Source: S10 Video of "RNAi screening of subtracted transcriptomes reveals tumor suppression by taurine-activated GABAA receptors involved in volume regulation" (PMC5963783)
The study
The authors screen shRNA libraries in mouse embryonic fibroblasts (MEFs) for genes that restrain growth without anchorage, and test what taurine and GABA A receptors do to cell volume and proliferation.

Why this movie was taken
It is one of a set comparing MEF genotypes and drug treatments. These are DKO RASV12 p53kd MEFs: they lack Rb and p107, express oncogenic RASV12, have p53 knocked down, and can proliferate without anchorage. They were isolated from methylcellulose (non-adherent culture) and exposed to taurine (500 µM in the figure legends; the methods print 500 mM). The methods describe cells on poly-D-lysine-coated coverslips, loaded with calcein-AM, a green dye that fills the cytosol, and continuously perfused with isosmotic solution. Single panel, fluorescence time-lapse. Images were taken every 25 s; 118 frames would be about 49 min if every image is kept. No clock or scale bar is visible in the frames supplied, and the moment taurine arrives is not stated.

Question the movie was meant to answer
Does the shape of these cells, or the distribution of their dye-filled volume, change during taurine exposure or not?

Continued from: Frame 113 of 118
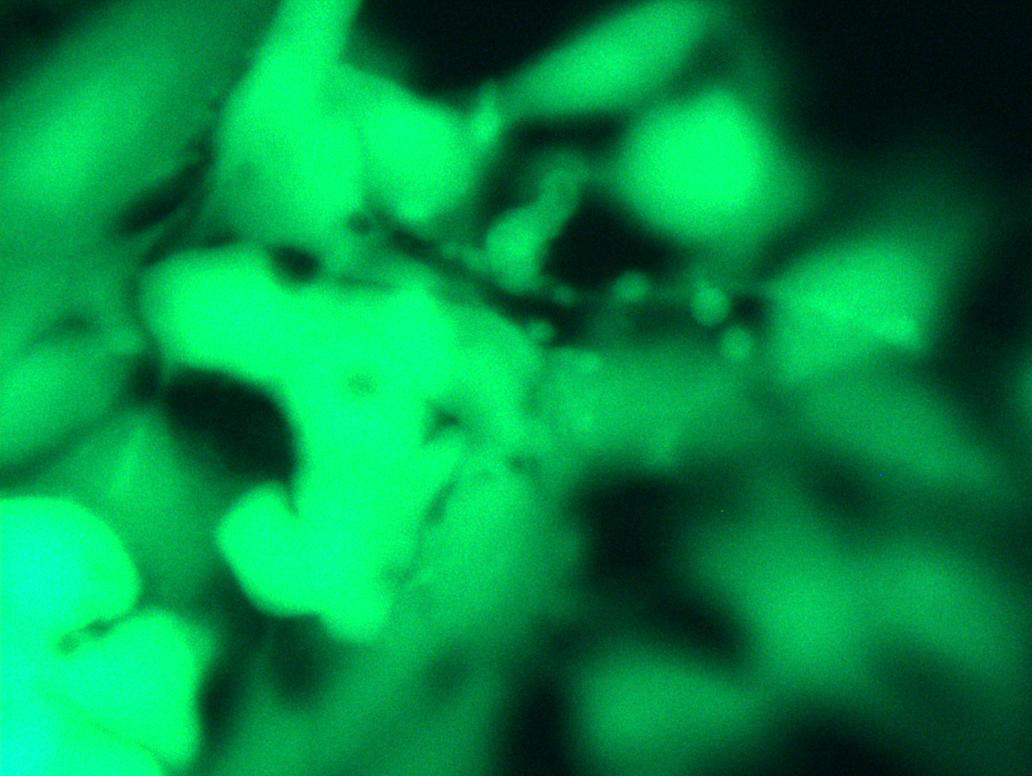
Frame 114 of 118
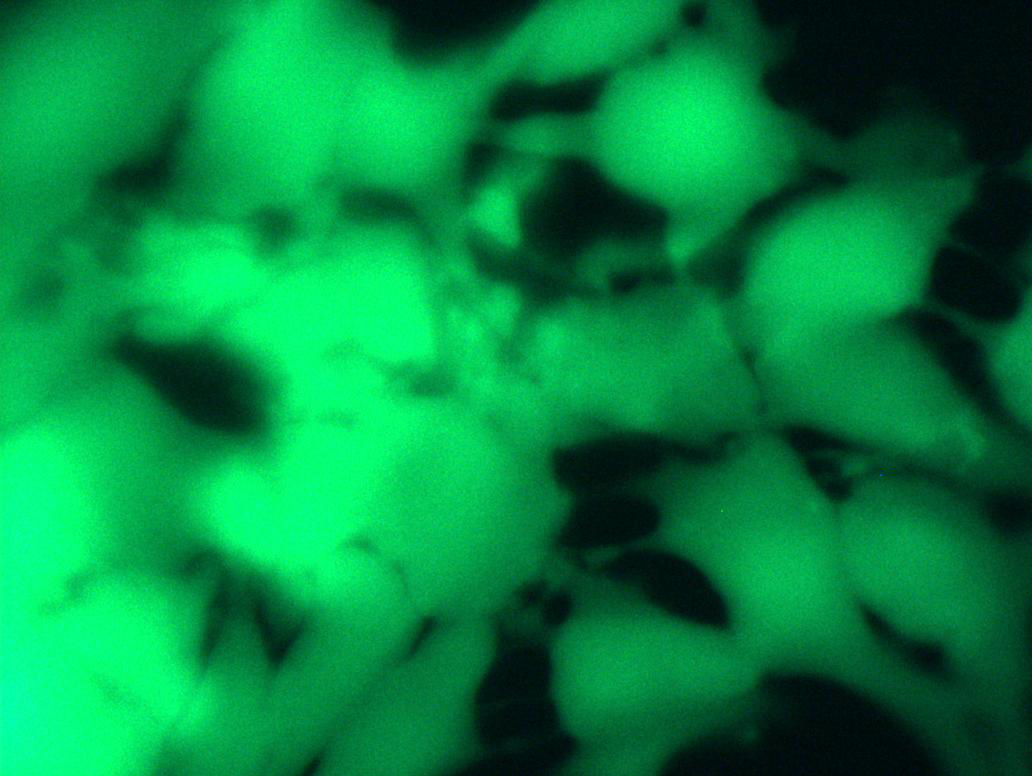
The attached cells have kept their shape. In one interval (25 s if every image was kept), the field jumps sideways, most cells dim by about 5–20% and the focal plane drops back toward the substrate. Such a large stage and focus change suggests an intervention, perhaps with a pause, so 25 s may understate the gap. The polygonal and spindle outlines sharpen and the fine bridges across their gaps reappear, while the piled-up cells blur. The rounded cell's outline returns to within about 3% of its width just before the earlier focus rise, so its broader look is not evidence of swelling.

This return confirms that the attached cells did not retract wholesale while out of focus: they remain spread and linked by processes. The rounded cell still has several tethers and no furrow; so long without division makes poor spreading somewhat more likely than mitosis. The beads are no longer distinct, so they probably lie above the substrate.

Two local changes do survive the focus match. The small cell beside the rounded cell's tether has drawn in its edge and become brighter while others dimmed, as if contracting. A faint bulge also projects from the lower bright cell beside the cluster, where there was an open gap at a similar plane. If taurine is present, these cells show no gross collapse.

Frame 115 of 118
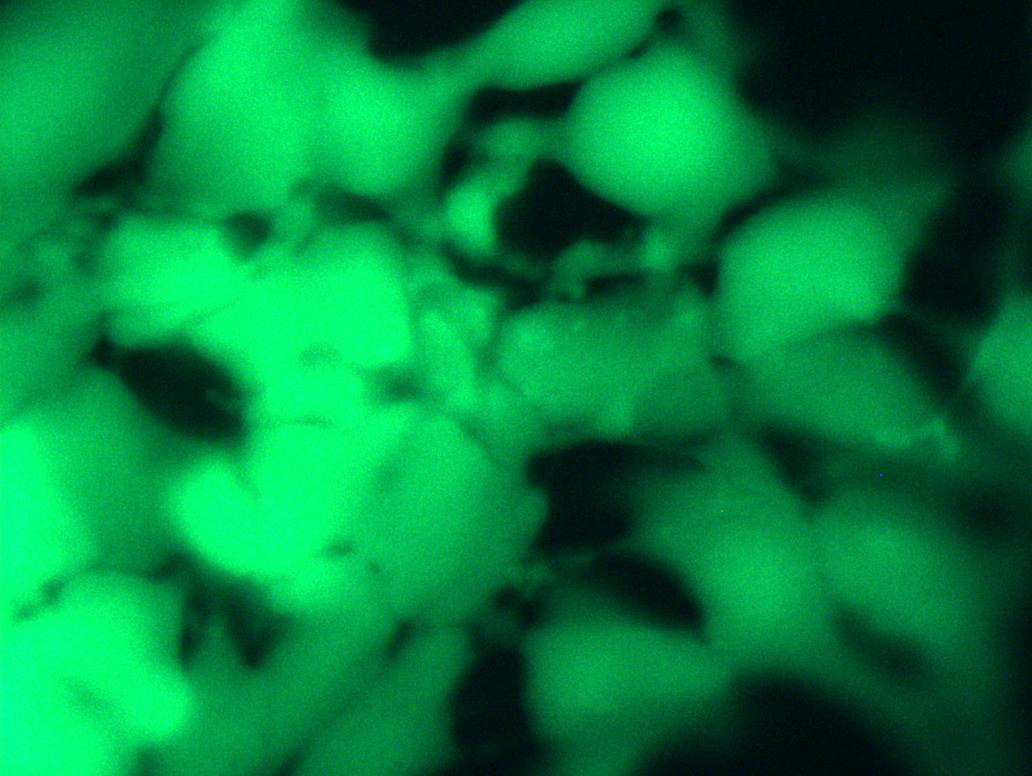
The cells have not measurably changed volume in this interval (25 s if every image was kept). The focal plane has moved partway back up, and the field has shifted together. The thin bridges between the attached cells blur, so neighbouring gaps seem to merge. Meanwhile, the clefts among the piled-up cells sharpen and a slender cell or process emerges beside the cluster. Real retraction would not also bring higher structures into focus.

The bulge on the lower bright cell beside the cluster becomes a distinct rounded lobe, projecting over the gap and the flat cell beyond it. It was already faint in the lower plane, so most of this is focus; the lobe probably lies above the substrate, as a bleb or broad protrusion would.

The rounded cell's outline changes by only about 1%, although its lower tether fades, as a substrate-level process would at a higher plane; no furrow appears. The flatter cell below it shows a curved margin and small bright spots, perhaps surface protrusions or overlying processes, which need not be new.

Calcein stays in the cells. If taurine is present, the wider-looking gaps cannot be read as shrinkage.

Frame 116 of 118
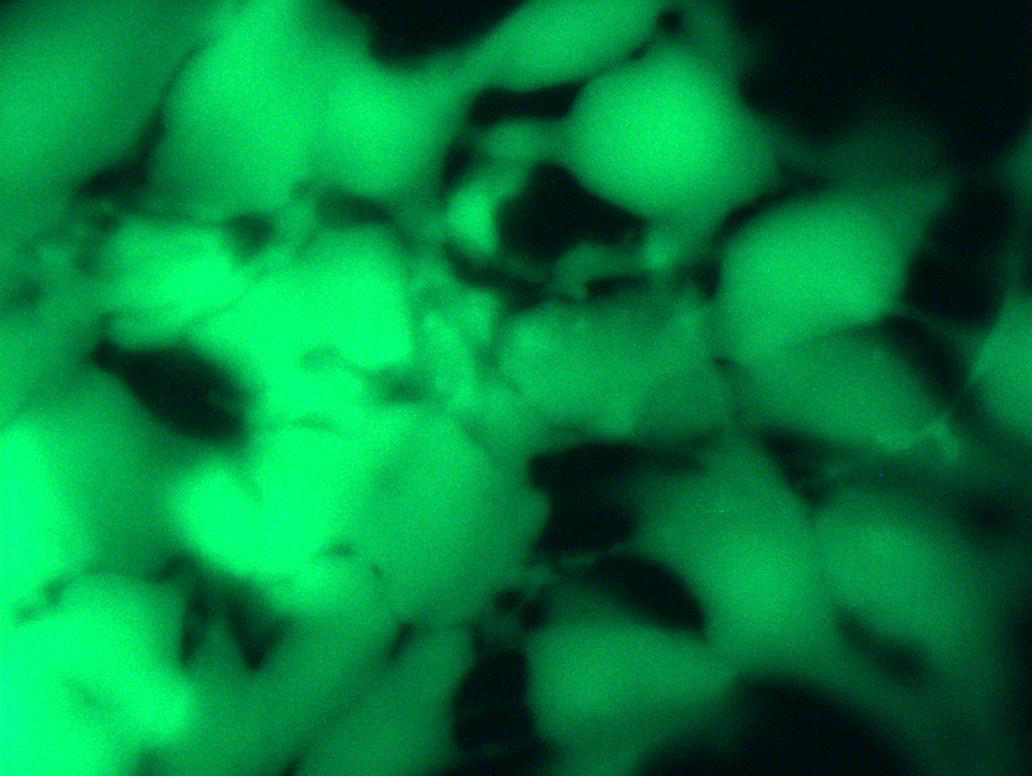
The cells have not measurably changed volume or shape in this interval (25 s if every image was kept). The rounded cell keeps its diameter and shows no furrow, the slender cell or process beside the cluster stays in place, and the surrounding gaps keep their size. With the focal plane nearly steady again, this comparison is firmer than the last two.

A fine strand linking cells across a gap, away from the cluster, looks slightly crisper, and faint bridges show in other gaps. A small focus shift is likelier than new outgrowth in so short a time, and it supports the view that bridges lost from sight had blurred rather than retracted.

The brightest piled-up cells look slightly dimmer, but their edges do not move and calcein does not drop sharply in any one cell, so defocus or bleaching explains this better than membrane leak or dilution by swelling. If taurine is present, cell water still appears balanced.

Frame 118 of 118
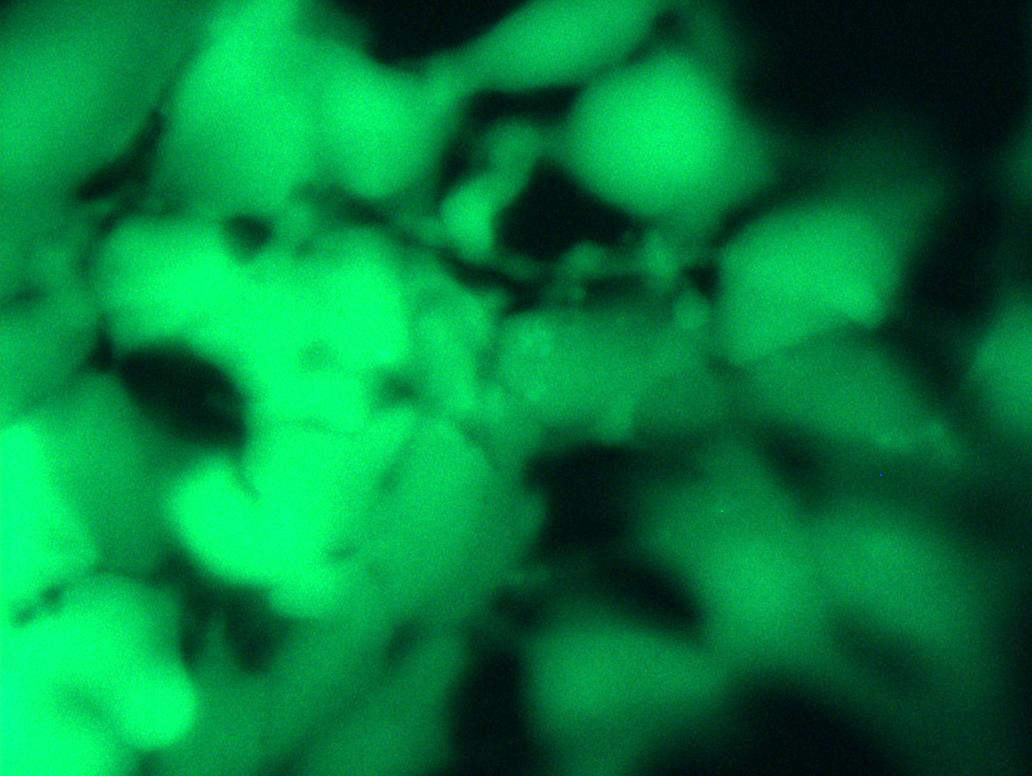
The cells end the movie with no general change in volume or shape. They hold nearly steady for one interval, and then the focal plane moves up again in the last one (25 s if every image was kept). The fine strand across the gap and the margins of the flat cells blur, while the beads below the rounded cell and the lobes of the piled-up cells sharpen. The rounded cell looks narrower, as a section nearer the top of a dome would.

The beads' return at this higher plane supports their lying above the substrate, and they have lasted without merging or emptying. The bulge on the lower bright cell now has a smooth, nearly spherical outline almost half as wide as the rounded cell. At a similar plane around frame 45 that space was still a dark gap, so this is real local outgrowth, most like a large bleb, though its last sharpening is partly focus.

Over about 49 min the cells kept most of their calcein, fading by roughly a quarter in the attached cells, and none visibly divided, rounded up or collapsed. If taurine was present for much of this, the population shows no sustained swelling. Low receptor activity, chloride near equilibrium or compensating ion fluxes could each explain that. Small height changes remain undetectable.

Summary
These MEFs set their volume by balancing ions and osmolytes, with water following; taurine could shift that balance through chloride channels or its own uptake. Times assume every image was kept.

At the start the cells were alive, retained calcein, and were mostly spread and bridged by thin processes. One was rounded but tethered, and others were piled up. Over the first 10 min (frames 1–25) outlines, gaps and processes held.

At about 12 min (frames 29–30) the focal plane rose, blurring the attached layer and sharpening the piled-up cells, and it kept climbing slowly until about 47 min (frame 113). Over this time calcein-filled beads came into view, the rounded cell's outline narrowed as a higher section of a dome would, and one bright cell beside the cluster crept into the gap next to it. At frame 114 the field jumped, most cells dimmed and focus returned to the attached cells, which were still spread and bridged. Focus then rose again by the end (about 49 min). No cell visibly divided or lysed, and calcein faded gradually, most simply through bleaching.

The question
The movie answers partly: I see no population-wide change in shape or dye distribution. Frames 29 and 114, both near the substrate, show the same attached cells with similar outlines and bridges, and the rounded cell differs in width by only about 3%. In the companion movie of non-adherent DKO RASV12 cells given taurine (S8), dye-filled spheres appear and enlarge, gaps fill in and overall brightness falls by more than half. Here it falls by about 16%, and the beads do not enlarge clearly.

Taurine's arrival is not visible, so this movie alone cannot show insensitivity to it. Focus changes, bright-cell saturation and the lack of height information could hide small changes.

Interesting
1. The lower bright cell beside the cluster pushes out a bulge, gradually from about frame 40 and nearly spherical by 118, almost half as wide as the rounded cell. Outgrowth is fairly certain, since frames at similar planes before and after differ; whether it is a bleb, and whether taurine caused it, is not. Membrane and myosin imaging at fixed focus, with vehicle controls, would test this.

2. A strand below the rounded cell carries calcein-filled beads that keep nearly the same size while they sharpen. They resemble the small blebs of responding cells but do not inflate, so they may be pearled processes or arrested blebs. Their persistence is fairly certain, their identity is not. Confocal stacks with membrane and actin labels would distinguish these.

3. The small cell beside the rounded cell's tether draws in its edge and brightens while its neighbours dim, which suggests local contraction. Confidence is moderate, because it also moves through focus. Z-stacks with a volume-independent reference dye would separate contraction from shrinkage.

